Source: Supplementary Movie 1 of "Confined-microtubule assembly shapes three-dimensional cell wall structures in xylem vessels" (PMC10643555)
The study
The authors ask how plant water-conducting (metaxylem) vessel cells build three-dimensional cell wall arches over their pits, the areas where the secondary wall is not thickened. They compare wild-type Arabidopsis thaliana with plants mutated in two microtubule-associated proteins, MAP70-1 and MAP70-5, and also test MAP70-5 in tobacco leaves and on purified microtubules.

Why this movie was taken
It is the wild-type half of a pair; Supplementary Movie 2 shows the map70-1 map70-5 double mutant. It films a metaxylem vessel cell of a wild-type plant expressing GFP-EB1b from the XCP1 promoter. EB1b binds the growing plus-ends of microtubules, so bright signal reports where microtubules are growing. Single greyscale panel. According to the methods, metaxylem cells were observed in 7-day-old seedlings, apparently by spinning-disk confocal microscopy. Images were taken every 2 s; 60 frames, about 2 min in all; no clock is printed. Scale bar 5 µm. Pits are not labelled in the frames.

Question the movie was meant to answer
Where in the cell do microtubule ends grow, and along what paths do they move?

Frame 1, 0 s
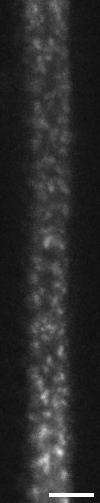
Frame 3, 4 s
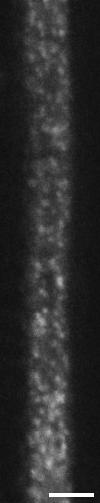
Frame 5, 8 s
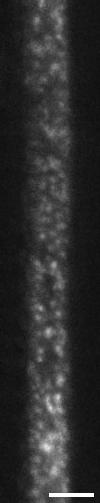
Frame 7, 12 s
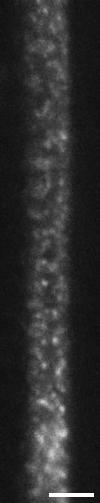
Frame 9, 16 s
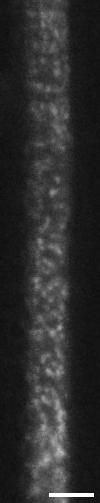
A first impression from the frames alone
Two growth geometries coexist: trackable ends cross obliquely at about 45°, while recurrent accumulations lie transversely. Seen (notes and frames): roughly 100 followed ends run nearly straight and oblique, yet the enduring pattern is transverse rows and slits, where ends could be followed less often. No end was seen turning around a rim. Inference: the pit border may not be traced by ends circling it. It may instead form where oblique ends stall, meet or are captured by a separate, more stable transverse bundle set. A simple rim-guidance picture would predict curved tracks.

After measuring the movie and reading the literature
Oblique growth between pits, crosswise patches at pits
In one developing water-conducting plant cell, microtubule ends grow mostly along one slanted direction while growing-end signal keeps building up in crosswise patches at the pits; the authors had already reported this contrast, and this movie does not settle whether single ends follow the pit rim or stop there.

The first reader saw two geometries in a wild-type metaxylem cell: growing microtubule ends moving obliquely, and lasting accumulations lying across the cell. Both are in the pixels of this one cell. Tracking gives 130 directed tracks against 13 after frame shuffling, nearly all in one oblique family growing both ways. Steepness depends on position: 36° from transverse at the midline, above 60° at the curved sides. "About 45°" is therefore partly projection, and the tracks are not two crossing sets. In 4 of 4 rows, transverse signal stays above the neighbouring cortex in 82-100% of frames.

Whether single ends follow the pit rim is not settled here. I find 6 rim-following candidates in 4 pits, more than in control places, but 1 of 15 frame shuffles gives as many. A path-template test passed in 2 of 4 pits and 8 of 12 controls. The rows look like small ellipses when averaged, yet a clear four-sided ring is measured in only 1 of 4. So the movie neither proves circling nor makes "no end was seen turning" a safe negative. The case for circling rests on the paper: Fig. 3f, which matches this movie by eye, shows circles, and Fig. 3g shows one comet on an arc.

The proposed alternative, that oblique ends stall or are captured at a transverse bundle, is not supported but not excluded. Ends of tracks are not significantly more frequent near pits (p = 0.22-0.72), although every estimate lies slightly above the far rate, and one distance bin is higher (20/95). Spots in pits are followed at least as often as elsewhere (36% against 31%). Net speed is 20-43% lower in pits; added circling comets lose about 17% from path curvature, and crowding could give the rest. With position matched, in-pit track angles differ only in the longest 8 tracks, so the transverse geometry rests on the rows, not on track directions.

The mutant movie, one cell, keeps oblique tracks but shows tilted rods, as the paper says. Fig. 3i plots pit angle as independent of cortical angle in the wild type. Mechanism, including the MAP70 role, is untested here. EB1b cannot reveal a stable captive microtubule, a limit the referees also raise. Nearest outside work, on protoxylem, finds ends in bands growing along the band. The contrast is real and already in the source paper; only descriptive numbers from one cell are added.

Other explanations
1. Oblique ends stall, end or are captured at a transverse bundle (the first reader). For: lower net speed in pits in all four selections (4.65 vs 8.1, 6.67 vs 8.38, 5.5 vs 8.64, 5.52 vs 8.78 µm/min; n=38, 27, 17, 8; p from 1e-5 to 0.004); no track fully crosses a pit band in 4 pits against 3 in 9 control rows, too few to use; end rate 20/95 at 5-10 px from a row against about 0.12-0.13 beyond 15 px. Against: the pooled end rate near pits is not raised significantly (110/459 vs 221/1050, p=0.22; 54/298 vs 128/751, p=0.72; 35/209 vs 66/484, p=0.29), although all three lie slightly above the far rate. Added ring comets lose about 17% of net speed from path curvature alone; the observed loss is 20-43%. Not excluded; about 15%.

2. A stable bundle or out-of-focus haze rather than growing ends. Against: row signal fluctuates within a few frames and contains tracks. A captive stable microtubule beneath it is invisible to EB1b. About 10%.

3. Crowding or tracking loss makes the contrast. Against: rows appear without tracking, and added comets in pits were recovered about as often as outside (35/48 ring, 23/48 through pit, 29/48 outside; 25-67 vs 11-48 of 75). For: matched for x position, track angle differs only in the longest tracks (28° vs 43.5°, n=8, p=0.04, random-row p=0.05; other selections p=0.17-0.72). About 5% for the rows themselves, but it may explain all apparent differences between individual tracks.

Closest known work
Nearest is the source, PMC10643555 (opened): same movie, circular EB1b projection, one arc-following comet, pit angle independent of cortical angle. It differs by reporting rim-following, opposite to the reader's inference, and gives no track statistics. What is left as new: only descriptive numbers (track angle by position, lower net speed in pits) from one cell.

PMC7843992 (opened, passages): protoxylem; tubulin ends in bands grow mainly along the band and often undergo catastrophe in gaps. Similar idea; different cell type and marker, no pits.

PMC6349933 (opened, passages): BDR1/WAL and actin rings at metaxylem pit boundaries; no EB1 tracking in what I read.

PMC9845754 (opened, passages): ICR2/ICR5 and microtubule dynamics in pit patterning; no EB1b pit tracks in what I read.

PMC11811878 (abstract opening only): protoxylem simulations of microtubule flexibility.

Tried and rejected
Rim-following count: above controls but not above time shuffle (1 of 15 shuffles reached the observed 6). Arc template: 2 of 4 pits, 8 of 12 controls (my earlier draft said 9). Four-sided ring dip: clear in 1 of 4. Elliptical kymographs: no clear constant-speed circling. Space-time correlation: pit boxes mixed, oblique lobes remain. Ends enriched at pits: not significant. Early contrast of 37% vs 19% of tracks within 30° of transverse vanished with matched x. Side note not pursued: tracked speed about 3.8 µm/min in the mutant and 8 in the wild type, one cell each.

